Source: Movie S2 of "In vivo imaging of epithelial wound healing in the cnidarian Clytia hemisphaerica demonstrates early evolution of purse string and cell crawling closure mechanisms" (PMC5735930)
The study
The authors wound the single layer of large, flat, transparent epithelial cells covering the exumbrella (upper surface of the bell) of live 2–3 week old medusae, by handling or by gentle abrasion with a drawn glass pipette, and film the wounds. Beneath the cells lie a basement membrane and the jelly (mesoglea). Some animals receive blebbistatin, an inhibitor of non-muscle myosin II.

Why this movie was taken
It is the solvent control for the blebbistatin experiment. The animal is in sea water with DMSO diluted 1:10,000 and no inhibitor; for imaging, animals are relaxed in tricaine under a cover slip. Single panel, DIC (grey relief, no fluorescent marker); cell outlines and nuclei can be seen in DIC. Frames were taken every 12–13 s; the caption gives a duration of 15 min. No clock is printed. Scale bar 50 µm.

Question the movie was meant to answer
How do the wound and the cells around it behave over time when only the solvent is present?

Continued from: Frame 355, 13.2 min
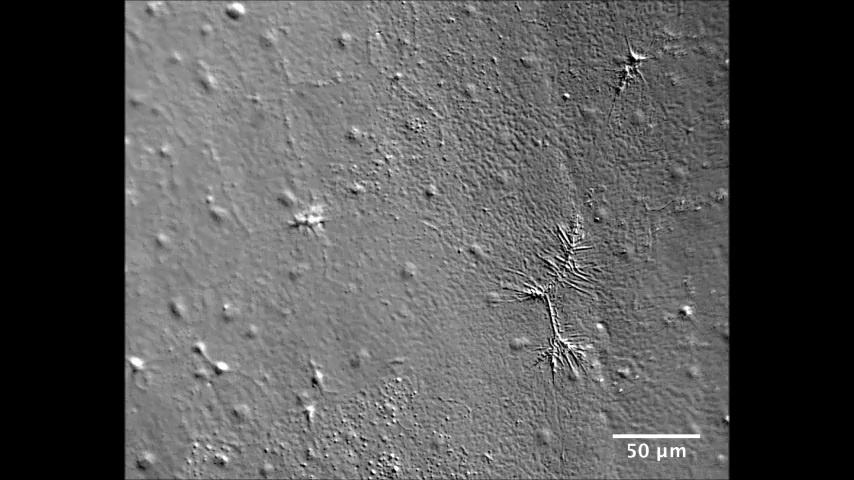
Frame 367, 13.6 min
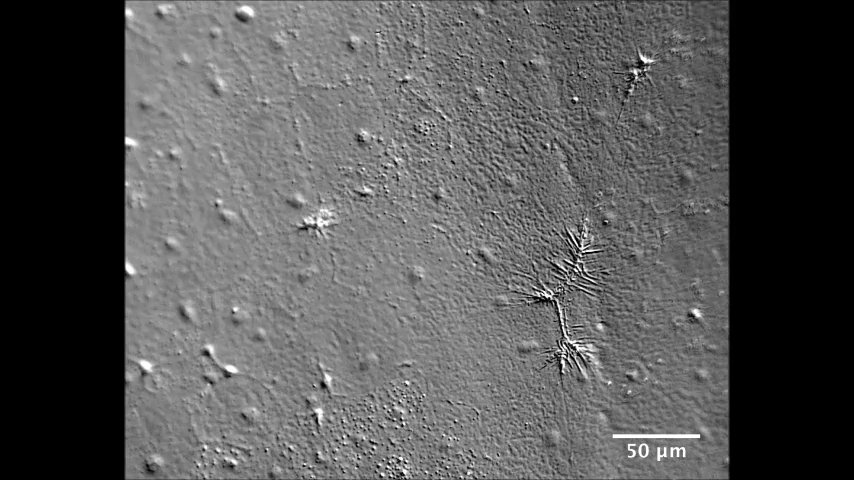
The marginal cells go on gathering slowly: the seam shortens by about 0.5 µm in these 27 s, a little over 1 µm per minute, with no gap reopening. The epithelium slides about 5 µm as one sheet, and that is discounted. The paired and large puckers come closer by only about 0.4 µm, so that arm is slowing first. The pull is weakening at most gradually.

The cells still carry the radiating folds, and a crease at right angles to the straight seam becomes longer and clearer on the granule-filled cell's side. Focus now changes little, so this is probably new buckling of membrane as the seam beneath it shortens, rather than smoothing. The thin line running back from the narrow-end puckers persists, which makes a real border or fold more likely than a focus artefact, but does not show that it is under tension. Distant cells keep their borders and granules, so the sheet has stayed intact around the closed wound.

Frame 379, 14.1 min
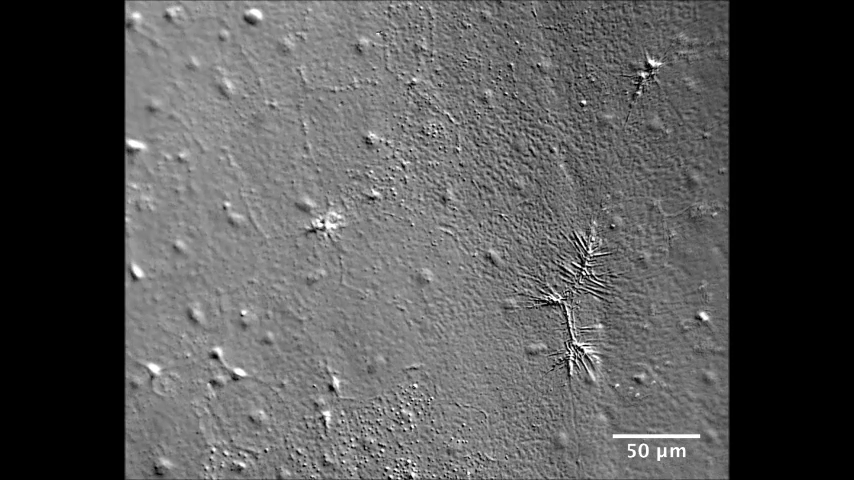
The marginal cells are still tightening the seam, by about 0.5 µm in these 27 s once the 5 µm slide of the epithelium is discounted. The arm toward the large pucker changes by no more than about 0.1 µm, so gathering is now mostly along the mid-wound seam. This fits a remaining pull that adhesion and folded membrane increasingly resist, first where the folds are densest.

The cells still carry their radiating folds, and the crease at right angles to the seam extends farther from it, so membrane is still being gathered rather than absorbed; a bright speck that does not travel with the tissue lies at its tip and exaggerates its length. The line running back from the narrow-end puckers fades as several distant borders become clearer, so its visibility depends on focus and is not a guide to tension. A pucker far from the wound looks more compact, without its pointed tail; focus could explain this too, and its neighbouring cells do not rearrange.

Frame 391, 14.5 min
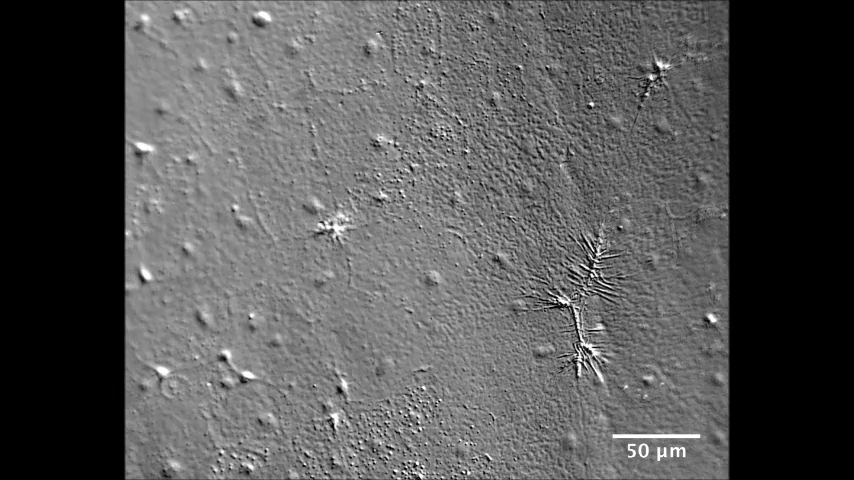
The marginal cells continue to draw the seam in, but more slowly: about 0.4 µm in these 27 s, after allowing for the 5 µm slide of the epithelium. The arm between the paired and large puckers no longer shortens. The contraction or adhesion that has gathered the seam since contact is therefore probably running down, or is nearly balanced by the resistance of the folded membrane.

The cells still carry dense radiating folds, and creases at right angles to the seam now lie along it, so covering the gap has not been followed by smoothing of the gathered membrane. Distant cells keep their neighbours and granules; some fine borders fade while others sharpen, as a focus change would produce. With only solvent present, the epithelium has gone from open gap to closed, strongly puckered contact within about 15 min, though DIC cannot show whether the seam is watertight.

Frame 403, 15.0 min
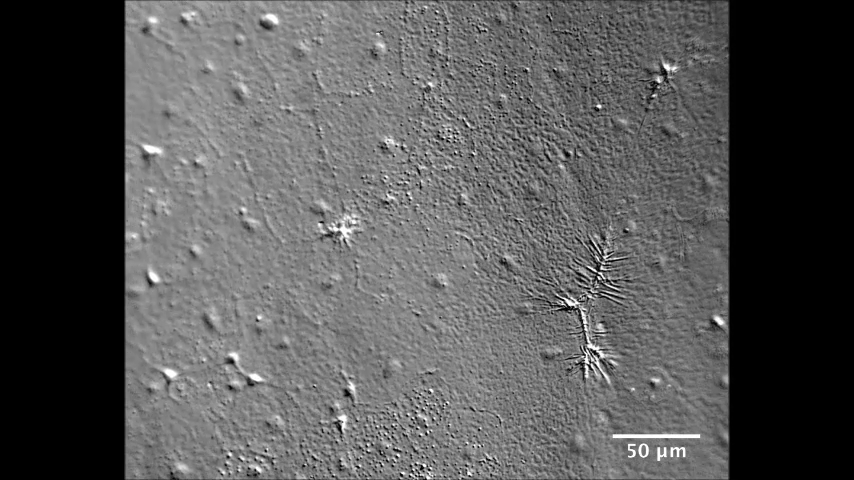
The marginal cells have now almost stopped gathering: for the first time since shortly after contact, the seam shortens by no more than about 0.1 µm in 27 s. The whole epithelium slides 4–5 µm, and the narrow-end, paired and large puckers travel with it along a continuous, straight seam. The remaining pull is probably balanced by adhesion and the stiffness of the folded membrane, although so short an interval cannot show whether this is a lasting end of contraction.

The cells still carry the radiating folds and short creases across the seam, so smoothing the membrane, if it occurs, must be much slower than covering the gap. Far from the wound most borders, nuclei and the small angular bodies linked by fine lines move together without changing their arrangement, but one distant junction remains gathered into a spiky cluster. In solvent alone, marginal spreading, corner gathering and seam shortening thus end in a puckered contact. DIC leaves open how much myosin II contributed and whether the seam is sealed.

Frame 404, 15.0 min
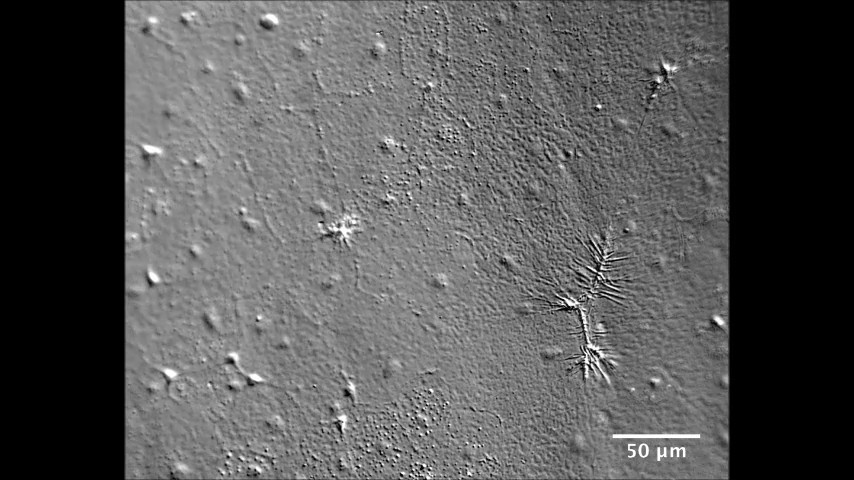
The marginal cells show no change here: the straight seam, the three puckers and their radiating folds are the same as before. Even the slide of the whole animal, 4–5 µm in each recent interval, is absent, and distant granules and cell bodies match in fine detail. This is therefore the same final moment shown twice, so it adds nothing to the slowing of the seam just before it.

The end state is as already described. With only solvent present, the cells have covered the gap by spreading thin, probably lamellipodial, fronts and gathering their corners, have then shortened the seam for several minutes, and still hold the folded membrane this left behind. How much of the gathering needs myosin II can be judged only against the blebbistatin-treated animals, and whether the seam is watertight remains unknown.

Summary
The exumbrella is sealed by one sheet of thin epithelial cells over a basement membrane. At 0.0 min the sheet had an open gap, and thin, probably lamellipodial, fronts already lined its long sides. The two fronts closed on each other steadily at 5–6 µm per minute. On the granule-filled cell's side the lamellipodium outran its cell body; on the opposite side body and front advanced together. From about 1 min corners of the margin also drew together, and by 2.9 min this was evident all round the wound.

Contact zipped from the narrow end (about 5.2 min) through mid-wound (about 5.8 min) and finished beside the paired puckers (about 7 min). After a short lag the cells shortened the seam by about 7–8 µm between 8.0 and 14.6 min, at 1–2 µm per minute, almost stopping by 15.0 min. Folds multiplied and remained. Tissue behind the margin was drawn in without exchanging neighbours: by 4.7 min about 8 µm just behind one margin, about 2 µm some 65 µm farther back, and almost nothing beyond about 100 µm.

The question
The movie answers clearly how the wound looks as it closes in solvent alone: the marginal cells cover the gap in about 7 min by spreading and drawing in their corners, then contract along a puckered seam without reopening.

It answers mechanism only partly, because DIC shows neither myosin II nor a watertight seal. In this paper's blebbistatin movie fronts also meet, but no comparable fan of folds forms and its caption reports no contraction after zippering. Later work in Clytia found that actomyosin contracts once lamellipodia cover the basement membrane (PMC13329811). The seam shortening here fits that phase, but this is one wound in one animal.

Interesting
1. A junction of intact cells over 100 µm from the wound, smooth at 0.0 min, thickens by 2.9 min, is a compact cross by 4.7 min and a spiky cluster by 12.5–15.0 min, while the tissue around it hardly moves toward the wound. It may be contracting on its own, or closing a small separate lesion. Small Clytia wounds raise actin at cell edges 3–4 cells away, through extracellular ATP (PMC10620158). Confidence that it changed: high; cause: low. Test: image actin, myosin and membrane at graded distances, with and without apyrase.

2. The granule-filled cell at the margin loses its sharp outline and fine granules between 0.0 and 9.8 min, while a few of its largest granules persist and a distant granular group stays granular. It may secrete, flatten or deteriorate. Confidence: moderate, because focus varies. Test: z-stacks with vesicle and viability dyes.

3. The large distant pucker already has fewer spikes by 2.9 min and stays that way, while the wound's folds multiply. It may be an older closure smoothing out: in another movie of this paper, folds along a closed seam fade in a phase labelled relaxation. Confidence: low. Test: follow closed wounds for hours with a membrane dye and z-stacks.

